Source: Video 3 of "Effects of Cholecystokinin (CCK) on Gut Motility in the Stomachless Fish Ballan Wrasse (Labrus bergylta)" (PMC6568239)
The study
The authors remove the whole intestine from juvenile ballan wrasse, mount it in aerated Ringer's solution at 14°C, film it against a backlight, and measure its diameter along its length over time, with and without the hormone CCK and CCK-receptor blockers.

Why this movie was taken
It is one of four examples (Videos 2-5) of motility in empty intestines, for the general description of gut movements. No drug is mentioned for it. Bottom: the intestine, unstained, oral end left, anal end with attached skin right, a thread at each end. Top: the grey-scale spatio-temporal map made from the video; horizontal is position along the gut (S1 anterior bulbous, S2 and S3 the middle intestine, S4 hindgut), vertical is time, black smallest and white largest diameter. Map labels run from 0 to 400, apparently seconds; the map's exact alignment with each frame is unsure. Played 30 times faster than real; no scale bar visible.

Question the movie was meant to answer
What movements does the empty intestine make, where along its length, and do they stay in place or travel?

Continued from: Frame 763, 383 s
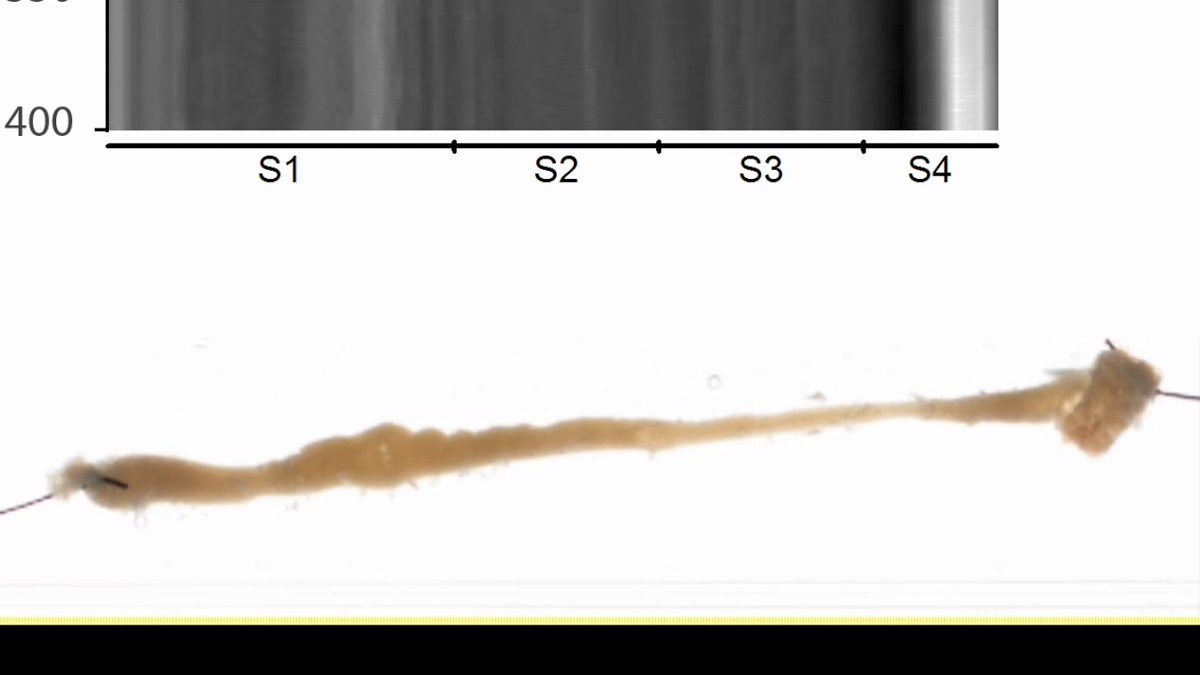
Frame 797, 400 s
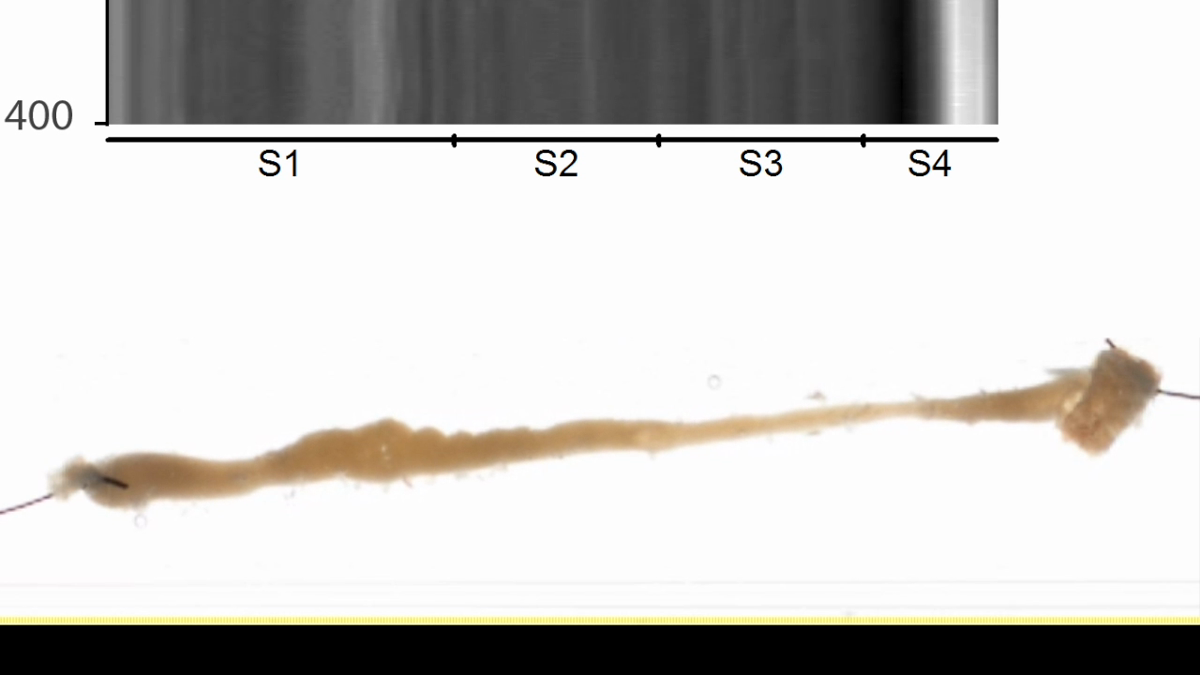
The anterior neck and bulge swing upward once more, fastest around 388-391 s, from the low point near 382 s toward another peak at the end of the recording. This is the next beat of the slow anterior rhythm, roughly 38 s after the last, and not a single release of slack. The tied oral tip, hindgut and skin stay almost still, and no ring of circular muscle closes, so the wall bends in place without transporting anything.

Weak shortening of longitudinal muscle along one side of the neck, repeated with a slow pacemaker, is the likeliest cause: the swing is regular, confined to the anterior segment, and continues unchanged while the rest of the gut has settled. A periodic bath current cannot be ruled out without marking the two sides of the wall or recording muscle voltage.

The posterior lift and stretch have levelled off, as expected of a viscoelastic wall settling at a new tension. The last stretch of the map shows nearly straight bands because a map of diameter is almost blind to bending; quiet bands here do not mean quiet muscle. There is still no propagating wave and no evidence of transport.

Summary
A stomachless wrasse's intestine must mix and move food itself. In fish guts generally, circular muscle narrows the tube, longitudinal muscle shortens it, and pacemaker cells and enteric neurons time and coordinate them. In this isolated, empty intestine no ring of muscle visibly closed between 0 and 400 s, but the anterior segment was not silent. From about 80-90 s its neck and bulge swayed sideways, growing to about a quarter of the neck's width, with a period of 37-39 s. Weak longitudinal muscle paced by slow waves is the likeliest cause; a bath current is not excluded.

The gut also lengthened by roughly 5-6%, partly slowly and partly in events imposed on it: a pull at the oral end at 198-199 s, a jolt of the whole field at 242 s, and a posterior lift from about 320 s, fast until 350 s. The stretch looks largely passive.

The map's S2-S3 ripples at labels 310-345 coincide with that lift and are almost certainly optical fringes.

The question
The empty intestine makes one repeated movement: a slow sway of the neck and bulge in S1. Neck peaks fall near 90, 131, 168, 205, 240-248, 283, 324 and 362 s, with another at the end. Neck and bulge move nearly together, so it stays in place. Widths there change by only a few per cent, so it is bending rather than a standing circular contraction, and the diameter map barely shows it. S2, S3 and hindgut show no definite contraction, and no wave travels toward either end. The ripples that seem to run orally are spaced 8 s apart in S2 and 4 s near S4, in step with how fast each site is being lifted, so they should not be counted as motility. Other empty guts of this study do show travelling rings, so one weakly active record cannot define the full repertoire; in fed preparations, contractions in S1 became rarer once it had emptied (PMC7877642).

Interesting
1. The neck's 37-39 s rhythm matches the interval of anterior contractions in two other guts of this study, about 38-40 s. The same pacemaker may drive full rings in those and only bending here; confidence is moderate. Record muscle voltage or calcium at the neck with high-magnification video, stop bath flow, block nerves with tetrodotoxin and L-type calcium channels with nifedipine.

2. The back of the bulge and front of the middle intestine lengthened by about 20% and thinned by about 10%, whereas oral tip to bulge kept nearly the same length. Thinning of that size is what stretch at constant wall volume predicts. I am fairly sure of the uneven stretch, but not whether this region is more compliant or lost longitudinal tone. Track surface markers under measured thread tension, before and after calcium-free Ringer's.

3. The S3-S4 junction stayed the narrowest place and kept its diameter within a few per cent throughout, although the map's narrow zone broadens and darkens. That map change is therefore not tightening. Sustained sphincter-like tone or a stiffer wall could hold it; confidence is low. Measure pressure there, compare relaxed with active tissue, and section it for thickened circular muscle.

